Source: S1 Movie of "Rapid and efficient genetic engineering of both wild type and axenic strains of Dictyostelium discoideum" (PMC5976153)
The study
The authors develop ways to culture, transfect and drug-select the social amoeba Dictyostelium with live bacteria as food instead of liquid nutrient medium. They use non-axenic strains (NC4, DdB) and axenic strains (AX2, AX3), which can also grow in liquid medium.

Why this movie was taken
It is part of the basic description of the culture method. Amoebae are filmed in a suspension of food bacteria at OD600 = 2. In the paper's standard method the bacteria are washed, live Klebsiella in SorMC, a phosphate buffer with 50 µM magnesium and calcium, in tissue-culture dishes at 22°C. The caption does not give the strain, the bacterial species or the microscope. The image is a single greyscale transmitted-light panel with no fluorescent marker. The printed clock runs from 00:00:00 to 02:37:20 over 473 frames, about 20 s per frame. No scale bar is visible.

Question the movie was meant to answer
How do Dictyostelium cells behave over time, in number, position and appearance, when kept in a bacterial suspension?

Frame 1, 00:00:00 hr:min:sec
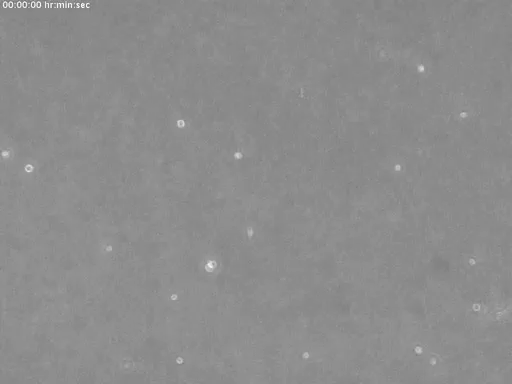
Dictyostelium amoebae are professional phagocytes, and here they share a buffer with their natural prey. The buffer offers little else to eat, so growth should depend on bacteria. In other work, amoebae sense bacterial products such as folate through G-protein-coupled receptors. They crawl by actin-driven pseudopods, wrap each bacterium in an actin-rich cup, and digest it in an acidified phagosome. Non-axenic strains depend on this route because they take up too little liquid medium by macropinocytosis. The movie asks whether amoebae in suspended bacteria settle, crawl, feed and multiply. Well-fed cells typically double in roughly three to four hours, so at most about one division per cell is expected in this recording.

At the start, the population is sparse: fewer than twenty clear amoebae, mostly single and well separated. Most are compact and round, with no obvious pseudopods, as expected of cells recently handled and not yet spread on the dish, though one frame cannot show whether they are attached or moving. Their differing sharpness suggests they lie at different heights, some perhaps still sinking. One close pair could be touching neighbours or a cell finishing division. The bacteria are not individually resolved and probably contribute to the faint mottling between amoebae, so feeding cannot yet be judged.

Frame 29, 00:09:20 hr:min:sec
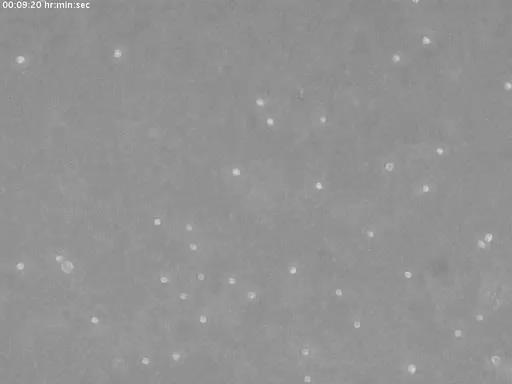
The amoebae are settling out of suspension onto the dish and starting to crawl. Their number in view roughly doubles to about forty in nine minutes, far too fast for growth with a cell cycle of hours. Arrival from above explains it better: single cells first appear as broad, blurred rings, then sharpen into compact bodies within a minute or so. Small clumps land too. The close pair of the first frame proves to be several piled-up cells, which start coming apart at 00:00:40; a group of three drops in at 00:01:20 and a pair beside the first clump at 00:02:00. The members of each crawl apart within minutes, so they were probably held by weak contacts, and these separating neighbours are not newly divided daughters.

Settled cells then go their own ways. Some cover several cell widths in about three minutes while a neighbour barely moves, so flow cannot account for it. They have probably gripped the dish and are pushing forward with actin-rich pseudopods while myosin II retracts the rear, though the protrusions are too small to resolve here. Crawling would bring them to fresh bacteria, but feeding itself is not visible.

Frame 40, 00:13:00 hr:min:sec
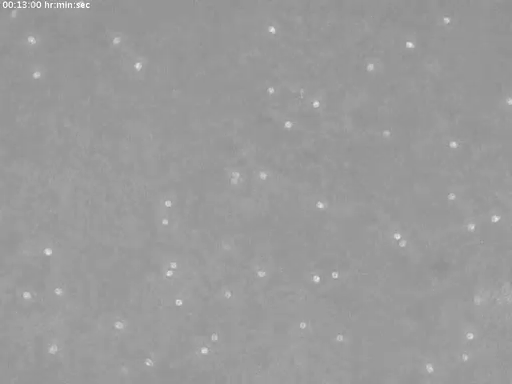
The settled amoebae are now crawling as individuals, and recruitment from above is slowing. The count rises only slightly, to the mid-forties, and a few broad, blurred rings still resolve into compact cells. Neighbours move in different directions: some travel about three cell widths in under four minutes, others hardly at all. If the cells are about 10 µm wide, the fastest reach several µm/min, a normal speed for feeding-stage *Dictyostelium*.

When cells meet, they do not stay together. One pair converges, touches and walks apart, and three cells cluster briefly before loosening. As with the clumps that landed earlier, separation alone therefore says nothing about kinship. It also fits unaggregated, vegetative cells: in other work, cAMP-guided streaming needs hours of starvation. Random crawling probably helps each cell encounter prey, although engulfment is not resolved.

One amoeba behaves differently. Bright, round and nearly stationary, it dims and elongates from about 00:12:40 into a two-lobed outline with no partner seen arriving. It is probably entering cytokinesis, though its daughters have yet to part.

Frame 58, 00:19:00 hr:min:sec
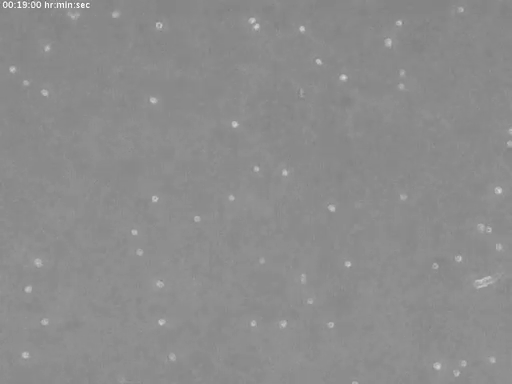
The first clear division is now complete. The bright, stationary amoeba that became two-lobed by 13:00 gives two small bodies that stay touching until about 15:20, then crawl apart to roughly six cell widths by 19:00. No second cell was seen arriving, so cytokinesis is the best reading: a myosin II ring pinches the cell and the daughters pull apart by crawling, although no nuclei or furrow can be seen.

Another touching pair walks apart steadily, each cell covering about five widths in six minutes, or perhaps 8–9 µm/min if cells are about 10 µm wide. Elsewhere, one of three clustered cells leaves while two stay close, so contacts are still loose and there is no streaming.

The count reaches the mid-fifties, too fast for growth alone; settling supplies most of it, with a few net arrivals across the edges.

Near one edge, a faint mottled patch present since the start, probably clumped bacteria or debris, tightens at about 17:00–17:20 into a bright, elongated body as an amoeba touches its end. The amoeba moves off without visibly engulfing it. Contact may have turned or gathered the clump, though a focus change could contribute.

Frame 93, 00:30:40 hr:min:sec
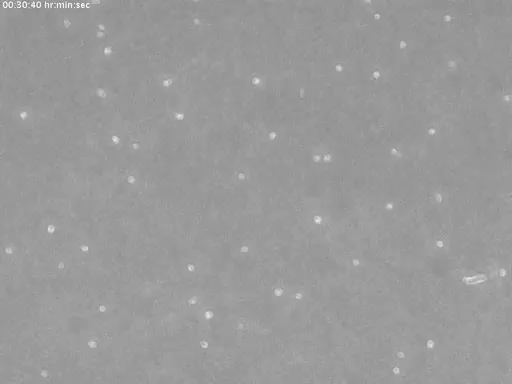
The founding population has finished settling, its density has levelled off, and a few amoebae are now dividing. The count stays in the mid-fifties and the broad blurred rings have nearly gone, which supports settling as the source of the early rise. Births do not show in the total, because slightly more cells leave across the edges than enter.

Two divisions near the top are clear. In each, a bright, round cell that barely moves for minutes dims, broadens and becomes two small bodies, at about 24:20 and 28:40, with no partner seen arriving. The first pair stays touching for about two minutes before crawling apart. Mitotic rounding followed by cleavage explains this; a third case on the left, at about 24:40, is less certain because another cell had just left it.

Contacts have other outcomes too. One pair converges, touches and pivots about itself for some three minutes while moving together; another walks apart, the faster member at perhaps 12–14 µm/min if cells are 10 µm wide. Neither streams nor clusters form.

The elongated body responds to contact. An amoeba touches its end at 28:00, the body spreads into a diffuse mass by 29:00 with the cell on it, and it is slender again by 30:20. It is probably a soft clump that cells can deform or turn, but bacterial uptake is unresolved.

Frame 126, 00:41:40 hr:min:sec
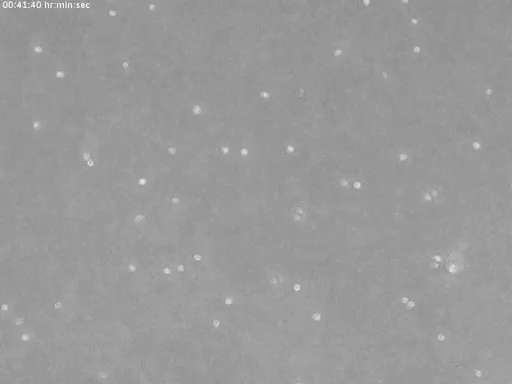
Two amoebae are now dividing. Each is a bright, round cell that stays almost in place with no neighbour approaching. One, toward the lower part of the field, broadens and shows two bodies by 40:00; another dims from about 40:00, elongates at 40:40, and has two small lobes by 41:20. Mitotic rounding followed by myosin II-driven cleavage explains this better than chance contact, although nuclei and a furrow are unresolved. The total, in the mid-fifties, hardly changes, as expected from an hours-long cell cycle.

Elsewhere two separated cells converge and stay touching for over a minute, while another pair parts and one member joins a third cell. No streams form.

The elongated body has opened out and moved. At 31:20–32:00 it spreads into a diffuse mass with an amoeba at its inner end, and by about 35:40 it lies some four cell widths farther in from the edge while fixed marks on the dish stay put. The amoeba may have pulled it, though local flow is possible. Cells then gather: a ringed cell sits on the mass from about 36:00, and several amoebae surround it by 40:20. Attraction to a bacterial clump is plausible, but some leave and no engulfment is visible.

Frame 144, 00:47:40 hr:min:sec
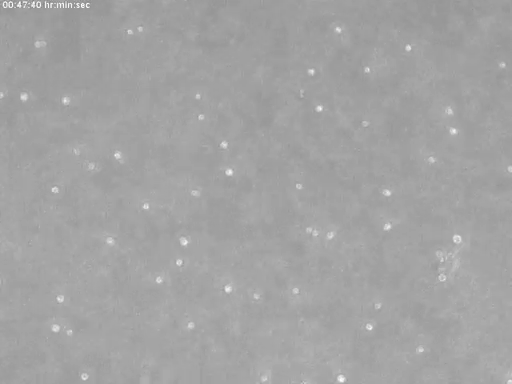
The amoebae are now completing divisions, so growth has begun alongside crawling. The dim, two-lobed cell from 41:40 has given two small bodies, already more than two cell widths apart by 44:20 and about six by 47:40. A second case is as clear: a large, bright, round amoeba stays put, becomes two small touching bodies by about 43:00, and these part after a few minutes with no partner seen arriving. A third, on the left, broadens as a passing cell brushes it and also becomes two by 43:00, so it is less certain. Another on the upper left dims and broadens from about 47:00. Myosin II cleavage followed by daughters crawling apart would explain all of them. Several divisions so close together in a small population could mean that some cells share cell-cycle timing, perhaps from recent handling. The count reaches the mid-fifties; crossings at the edges roughly cancel.

Daughters do not stay with kin: one touches a cell from another pair. A small cluster elsewhere forms and loosens. At the diffuse mass, three or four amoebae linger for minutes as larger rings, probably because they have climbed onto it. Grazing on clumped bacteria is possible, but uptake is unresolved.

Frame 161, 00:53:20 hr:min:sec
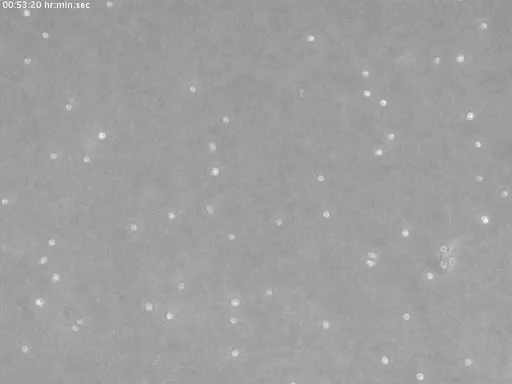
The amoebae keep dividing while they explore and trade contacts. On the upper left, the cell that was broadening at 47:00 is two small bodies by 48:00; they stay touching for over three minutes, shifting slightly together, then part from about 51:20. Below it, a bright, round amoeba that has hardly moved for several minutes dims and is becoming two by 53:20. No partner was seen arriving in either case, so cytokinesis is likely, and in the first the daughters probably need time to break their last link and regain traction.

Other pairs form by meeting. Two well-separated amoebae crawl toward each other and touch by about 52:40. Another pair converges, touches around 51:20 and parts by nearly three widths two minutes later, a collision that ends much like a division.

At the diffuse mass there is turnover. One of the cells there crawls off for about four cell widths, and the large round one at its edge also leaves, while about three ringed cells remain. This argues against trapping or irreversible clumping. Cells may visit, graze on clumped bacteria and move on, but uptake is unresolved.

The count is about sixty, helped by divisions and a small net gain across the edges. Cells remain dispersed without streams.

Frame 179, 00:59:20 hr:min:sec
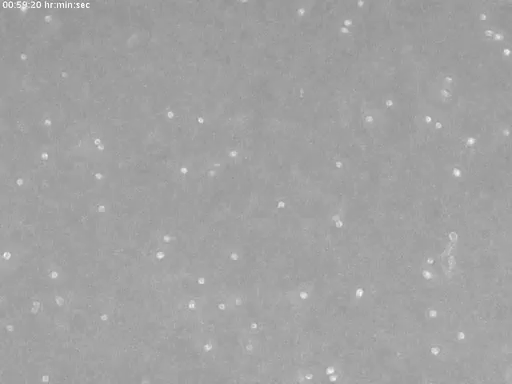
The amoebae pass through a burst of division. At least three, and probably four, divide in these six minutes. In each, a bright, round cell that has almost stopped crawling dims, stretches and becomes two small bodies with no partner seen arriving: one near the lower edge at about 56:00, two at about 57:00 in the left half and near the centre, and one at lower left that is still elongated at 59:00. The daughters touch for a minute or two, as in the earlier pairs, before moving apart. Furrows and nuclei are unresolved, but the repeated sequence makes cytokinesis the best reading, and its clustering in time suggests that part of the population shares cell-cycle timing.

Elsewhere, touching pairs come from meetings. Two amoebae close from about six cell widths to contact within two minutes, then stay together for over a minute and a half. Another cell leaves one partner, touches a second, and starts to separate again. No shared direction or streaming supports aggregation.

At the diffuse mass, the ringed cells have rearranged into an elongated row, one staying at its end for over three minutes. They may be crawling along or reshaping a bacterial clump, but uptake is unresolved. The count reaches the mid-sixties, from these births and a small net gain across the edges.

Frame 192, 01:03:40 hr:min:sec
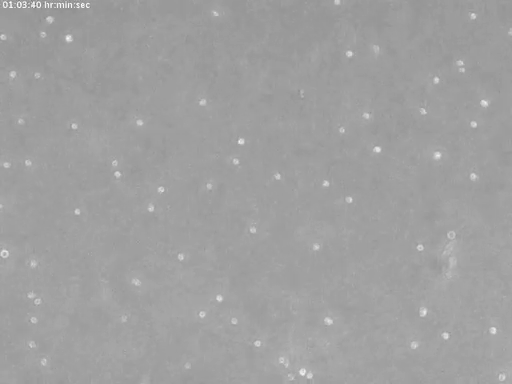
Daughters from the recent burst of division are now crawling apart. Two small cells touching at 59:20 end about eight widths apart, and one of them then meets a third cell. At lower left, the elongated cell of 59:00 has become two compact bodies that also diverge, and one joins an incoming neighbour. Each pair came from a single bright, nearly stationary cell, so cytokinesis is likely although no furrow is visible. Another pair is harder to read: its two lobes become one bright outline at about 01:00:00, reappear as two touching bodies, then part by about four widths. Since two bodies were present before the outline closed, one crawling over the other is the simpler explanation.

Contacts remain short-lived. Four amoebae line up by 01:02:20 but spread out within about a minute, so the file is probably chance crowding rather than a cAMP-guided stream. A loose group of four or five forms elsewhere.

At the diffuse mass, one ringed cell stays at the end while a bright neighbour crawls away, so residence varies; feeding is still unresolved. The count, in the high sixties, is only slightly higher, and no new cell begins to divide.

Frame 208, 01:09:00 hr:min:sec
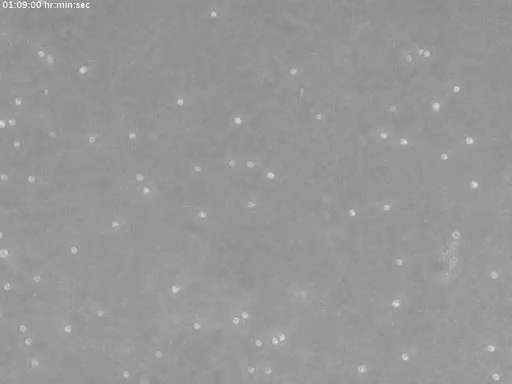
The amoebae are mainly exploring and exchanging neighbours, and no new division is clear. The count stays in the high sixties, as expected when five minutes is a small part of an hours-long cell cycle. Among three clustered cells, one appears to change partners: its touching neighbour crawls off, and it pairs with the third. The new pair then travels more than three cell widths while still touching and nears a fourth cell. Moving together probably reflects weak, reversible adhesion, and is not enough to suggest streaming. Elsewhere two cells approach within about three widths without touching.

One large, bright amoeba blurs and elongates at about 01:06:40, then becomes a single compact body again. That fits spreading or pseudopod extension and warns that a brief two-lobed outline alone, as in the ambiguous case near 01:00:00, is weak evidence for cleavage.

The ringed cell at the diffuse mass keeps its place throughout, so it may be lingering on clumped bacteria, but uptake remains unresolved.

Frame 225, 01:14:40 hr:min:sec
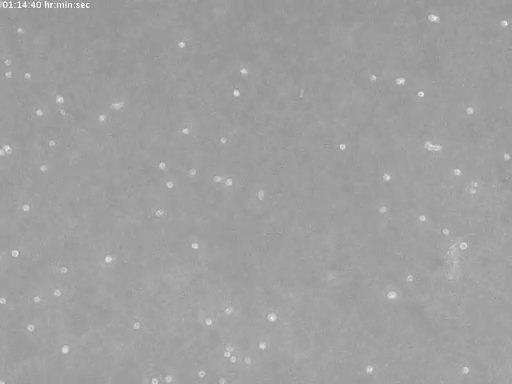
One amoeba divides, and nearby collisions show how easily crawling cells imitate it. The division is to the upper right of the diffuse mass, near the edge: a bright, round cell that has stayed in place since before 01:09:00 stretches at 01:12:20, and by 01:13:20 is two small bodies, still touching at 01:14:40. Halting and rounding before stretching fits mitosis followed by spindle elongation and myosin II cleavage, though no furrow is resolved.

Closer to the centre line of the field, another bright amoeba looks equally convincing at 01:14:40, stretched to about two cell widths with lobed ends. It is two cells, however: a neighbour crawls up to the bright, round one, covers it by 01:14:00, and the overlapping pair then lengthens. A third cell beside them stays separate throughout, so the number of bodies does not change. On the left, an amoeba that was crawling steadily blurs and elongates from about 01:14:00 without yielding two bodies.

A bright amoeba below the diffuse mass has barely moved since 01:09:00 and could be preparing to divide.

Cells near the mass exchange places; the ringed resident holds its upper end until at least 01:12:20, and feeding is unresolved. The count is about seventy, with no streaming.

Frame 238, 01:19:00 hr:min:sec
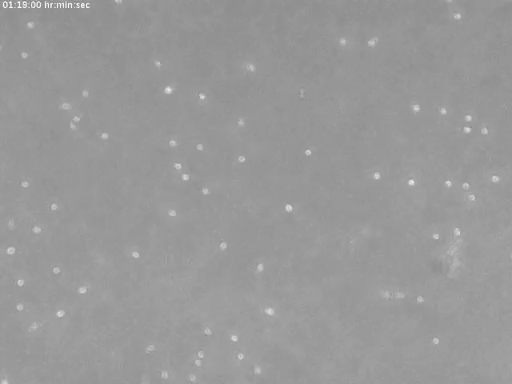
One of the amoebae flagged earlier divides, while the other proves to have been a collision. The stationary bright amoeba below the diffuse mass dims and broadens at 01:16:00, becomes two bodies by 01:16:40, and its daughters start to part only around 01:19:00. The pair near the edge, two bodies since 01:13:20, also remains together. Such delays probably reflect the time daughters need to break their bridge and regain traction after myosin II cleavage; in other work, *Dictyostelium* cells held off the surface furrow but fail the final cut [PMC5735089]. No bridge is resolved here.

The stretched body to the upper right of the mass separates by 01:15:20 and its two members are about five widths apart by 01:16:00. They crawl off at once because they were two overlapping cells, not new daughters. On the left, an elongated cell becomes a single compact body by 01:15:20, while farther up, a bright stationary one dims and broadens at 01:19:00, probably beginning to divide. A two-lobed body near the top edge becomes a pair that parts slowly, but its origin is uncertain.

A large ringed cell lingers at the mass's upper end, with uptake unresolved. The count stays about seventy, because slightly more cells leave across the edges than enter.

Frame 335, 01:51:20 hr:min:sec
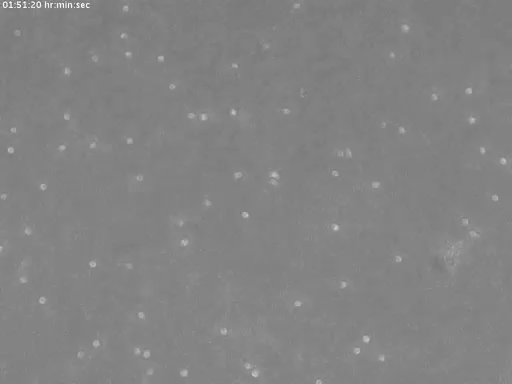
The amoebae are holding a nearly steady density while a few divide. About seventy are in view, as at 01:19:00. A 3–4 h doubling time would add six to nine cells in this half hour. Three divisions are clear, each from a bright, round, nearly stationary cell with no partner arriving: at about 01:20:00 on the left, 01:22:00 low in the field, and 01:35:40 toward the upper right. Entries and exits across the edges balance, so growth here looks slower than in the burst around 00:57, not merely hidden by traffic.

Touching pairs otherwise come from meetings. Two cells to the upper left of the diffuse mass close from about five widths to contact by 01:50:00, pivot around each other and begin to loosen. Two near the centre also converge and touch. Left of centre, a large, elongated body at 01:48:00 becomes two small ones by 01:51:20, but it formed when cells that had crowded together from about 01:45:40 overlapped, so it is no division.

From about 01:24 to 01:50 the diffuse mass holds its shape and place with few or no amoebae clearly on it, so it is no constant attractant. Two cells then reach it from different sides and touch at its upper edge; uptake remains unresolved. There is no streaming, though that is weak evidence of feeding, since even starved cells rarely stream within two hours.

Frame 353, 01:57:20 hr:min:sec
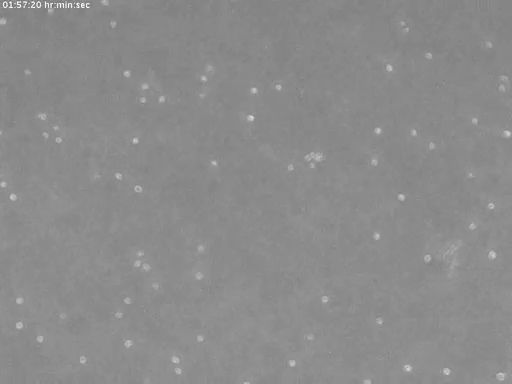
The amoebae have gathered into a small, tight group right of centre, the clearest cluster so far away from the diffuse mass. Three cells are already crowded together by 01:54:00 and stay within about a width of each other. Another crawls in from the upper left, joining by 01:57:00, so about five now touch. At least one member thus arrived by crawling. A shared patch of bacteria could hold them, or weak cell adhesion, but neither is visible.

One amoeba divides near the top of the field, toward the right. Bright, round and almost stationary until about 01:54:20, it dims, stretches by 01:55:20, and is two small bodies by 01:56:00, still close at 01:57:20. No partner was seen arriving.

Other contacts break. One pair, touching at 01:54:00, ends about twelve widths apart; another parts after staying together for over 90 seconds. On the left, an amoeba becomes a larger, sharper ring and barely moves after 01:55:20, perhaps rounding for mitosis, though a height change could look similar.

Amoebae have left the diffuse mass's upper edge while another nears its left side. The count reaches the high seventies, too quick for growth alone; a net gain across the edges contributes.

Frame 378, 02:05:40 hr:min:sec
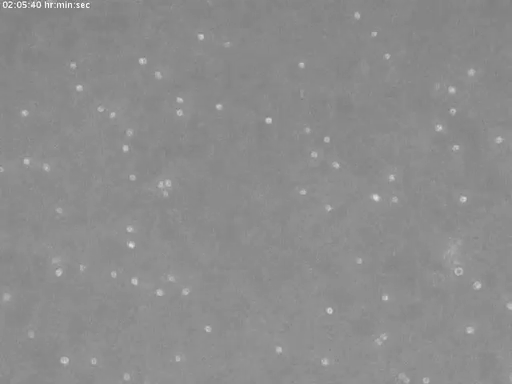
The tight group right of centre has come apart: by 02:02:20 no five-cell cluster remains, and amoebae there are spaced out. Contact was therefore reversible, arguing against firm aggregation, though a local food patch could still have held them briefly.

The possible mitotic ring on the left did not divide. It stays a single ring until about 01:59:40, when another cell comes up to it, then shrinks to a compact body and crawls off. A change of height or spreading, perhaps while resting, explains it better than mitosis. The touching pair nearby formed when two other cells met at about 02:01; it crawls as a unit, overlaps into one bright body around 02:04:20, and a third cell joins by 02:05:40.

Other amoebae keep trading partners. At lower left, two converge from about three widths, touch near 02:03:40, pivot and part by over three widths. A nearby cell elongates, then becomes one dim, round body, so stretching alone again proves no division.

A ringed amoeba and a bright neighbour linger at the diffuse mass's lower edge for over three minutes, possibly grazing, with uptake unresolved. The mid-seventies count shows no clear net growth, and no division is seen.

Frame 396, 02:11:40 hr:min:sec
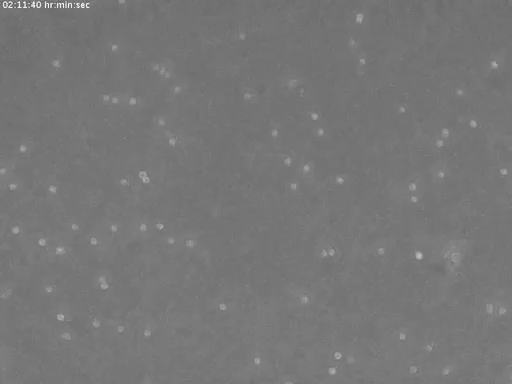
The amoebae keep colliding, pairing and separating, while their number stays just under eighty. The three cells grouped at 02:05:40 are no longer together by 02:08:20. Two pairs then form on the left, each closing from about three widths to contact by 02:09:40. One pivots almost in place and the other crawls as a unit, both still touching two minutes later, probably through weak adhesion. Since these partners were seen arriving, neither pair is newly divided daughters. By contrast, three cells between these pairs crowd together near 02:10:00, then spread three or more widths apart.

One amoeba on the upper left probably divides. It dims and broadens from about 02:07:40 with no partner arriving, and two small bodies lie side by side by about 02:08:40, staying in contact for minutes. Below and right of the diffuse mass, a bright, round amoeba lingers and dims by 02:11:40 beside a second body, but that body crawls in across the nearby edge at about 02:11:20. This is a meeting, not cleavage.

A ringed cell has moved from the diffuse mass's lower edge into it, perhaps grazing; uptake remains unresolved.

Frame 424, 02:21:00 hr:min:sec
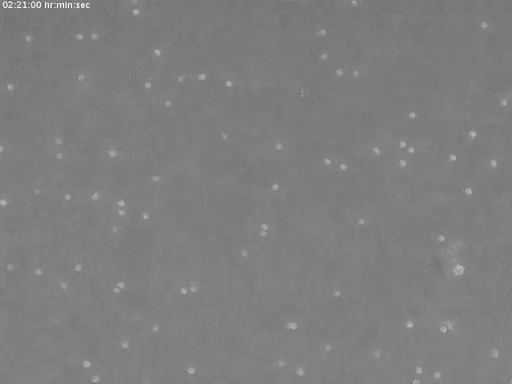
The amoebae still exchange contacts by crawling, with one good division. On the left, a round cell that has barely moved dims and stretches from about 02:14:00, and two small bodies are clear by 02:16:00. They stay touching until about 02:18:40, then move some two and a half widths apart. No partner was seen arriving, so cytokinesis is likely.

Other pairs form by meeting. Also on the left, two cells close from about five widths to contact by 02:19:00, and two others from about four widths by 02:20:00. Both pairs pivot while touching, probably through weak adhesion. Below centre, two more converge and overlap into a stretched, two-lobed body at 02:21:00 that mimics cleavage. A separate touching pair parts by five widths, but its origin was not followed.

At the diffuse mass, a bright amoeba crawls up to the ringed one and touches it by about 02:14:40. The two lie side by side as a double ring, then overlap from about 02:19:00 into what looks like one large ringed cell at the lower end, while another crawls to the upper left edge. Shared food could keep them there, but uptake is unresolved. About eighty cells are present, no clear increase.

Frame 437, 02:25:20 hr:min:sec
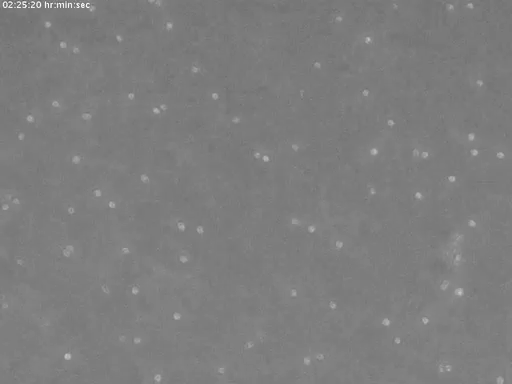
Amoebae around the diffuse mass keep trading places, and the large ring at its lower end breaks up. That ring is two overlapping cells that met there earlier. From about 02:23:40 it loses its outline. A visitor approaching from below meets one member just outside the mass by 02:25:00, and a compact bright cell stands about three widths clear by 02:25:20, while the other member remains inside. The ring's large size thus came from overlap, with the cells probably also raised on the mass, and the two bodies are not daughters. Another visitor crosses from the upper left edge to the upper right and leaves. Such visits fit brief grazing, with uptake unresolved.

The two-lobed body at 02:21:00 separates by 02:22:20, as expected of colliding cells. Another touching pair near the centre crawls about five widths together before loosening. On the left, two cells meet and overlap into one broad body, the reverse of division. No convincing cytokinesis occurs, and the count stays about eighty.

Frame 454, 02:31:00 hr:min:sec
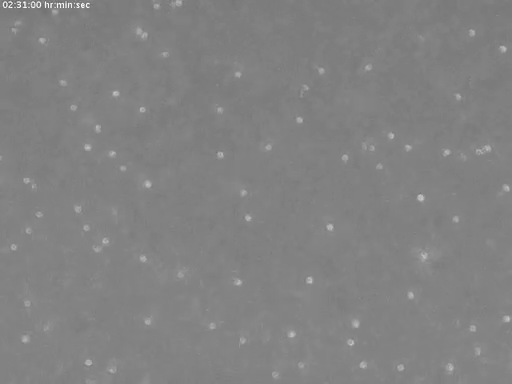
Amoebae are probably dragging and packing together the diffuse mass again. A visitor enters its lower end at about 02:26:40, just as another cell leaves at the upper right. Within a minute the mass tightens around the cells inside and begins to shift, moving about four cell widths leftward while a round amoeba just above it barely moves, which rules out stage drift. The mass is still elongated around ringed cells at 02:28:00, but by 02:31:00 it is a small halo around one bright, irregular body. No cell is seen leaving after 02:28:40, so those inside have probably crowded together. Some bacteria may have been eaten, but tilting or loss of focus could also shrink it, and uptake remains unresolved.

Two amoebae divide to the upper left and, less certainly, the upper right of the mass. The first, bright and stationary until 02:26:20, dims, broadens and is two bodies by 02:29:20, still touching at 02:31:00. The second dims and becomes two-lobed from 02:25:40, but passing cells crowd it.

Elsewhere contacts stay brief. Below centre, two cells close from about three widths, touch near 02:29:40 and part by 02:31:00. The stationary cell above the mass might be preparing for mitosis, but has not divided. The count stays about eighty.

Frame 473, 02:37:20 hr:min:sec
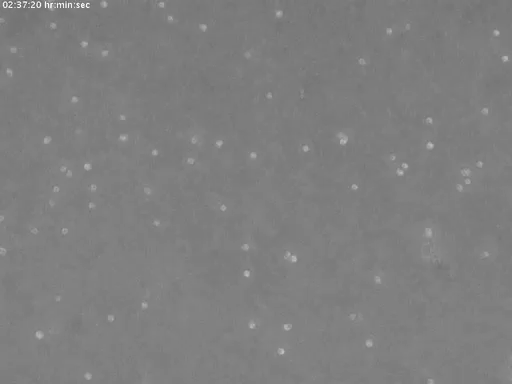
The amoebae end the recording as a dispersed, motile population, with local numbers set more by traffic than by growth over these six minutes. The count slips to the mid-seventies as cells along the lower edge thin to about half, probably by crawling out of view. No convincing division occurs. Two cells below centre close from about four widths to contact, and the formerly stationary amoeba above the mass meets one arriving from above, weakening its mitotic reading. Another pair right of centre overlaps into one bright body, its origin unclear.

The diffuse mass has opened out again below a bright cell that stays at its upper end for about three minutes. Its compaction at 02:31:00 was therefore reversible, probably tilt, focus or cell rearrangement rather than consumption.

Overall, settling supplied most of the early rise. After that, crossings of the edges roughly cancelled over the recording as a whole, so the later rise came mainly from divisions, often heralded by a bright cell that stopped crawling. Cells crawled throughout without lasting aggregation, as expected of vegetative amoebae, but feeding on bacteria was never directly resolved.

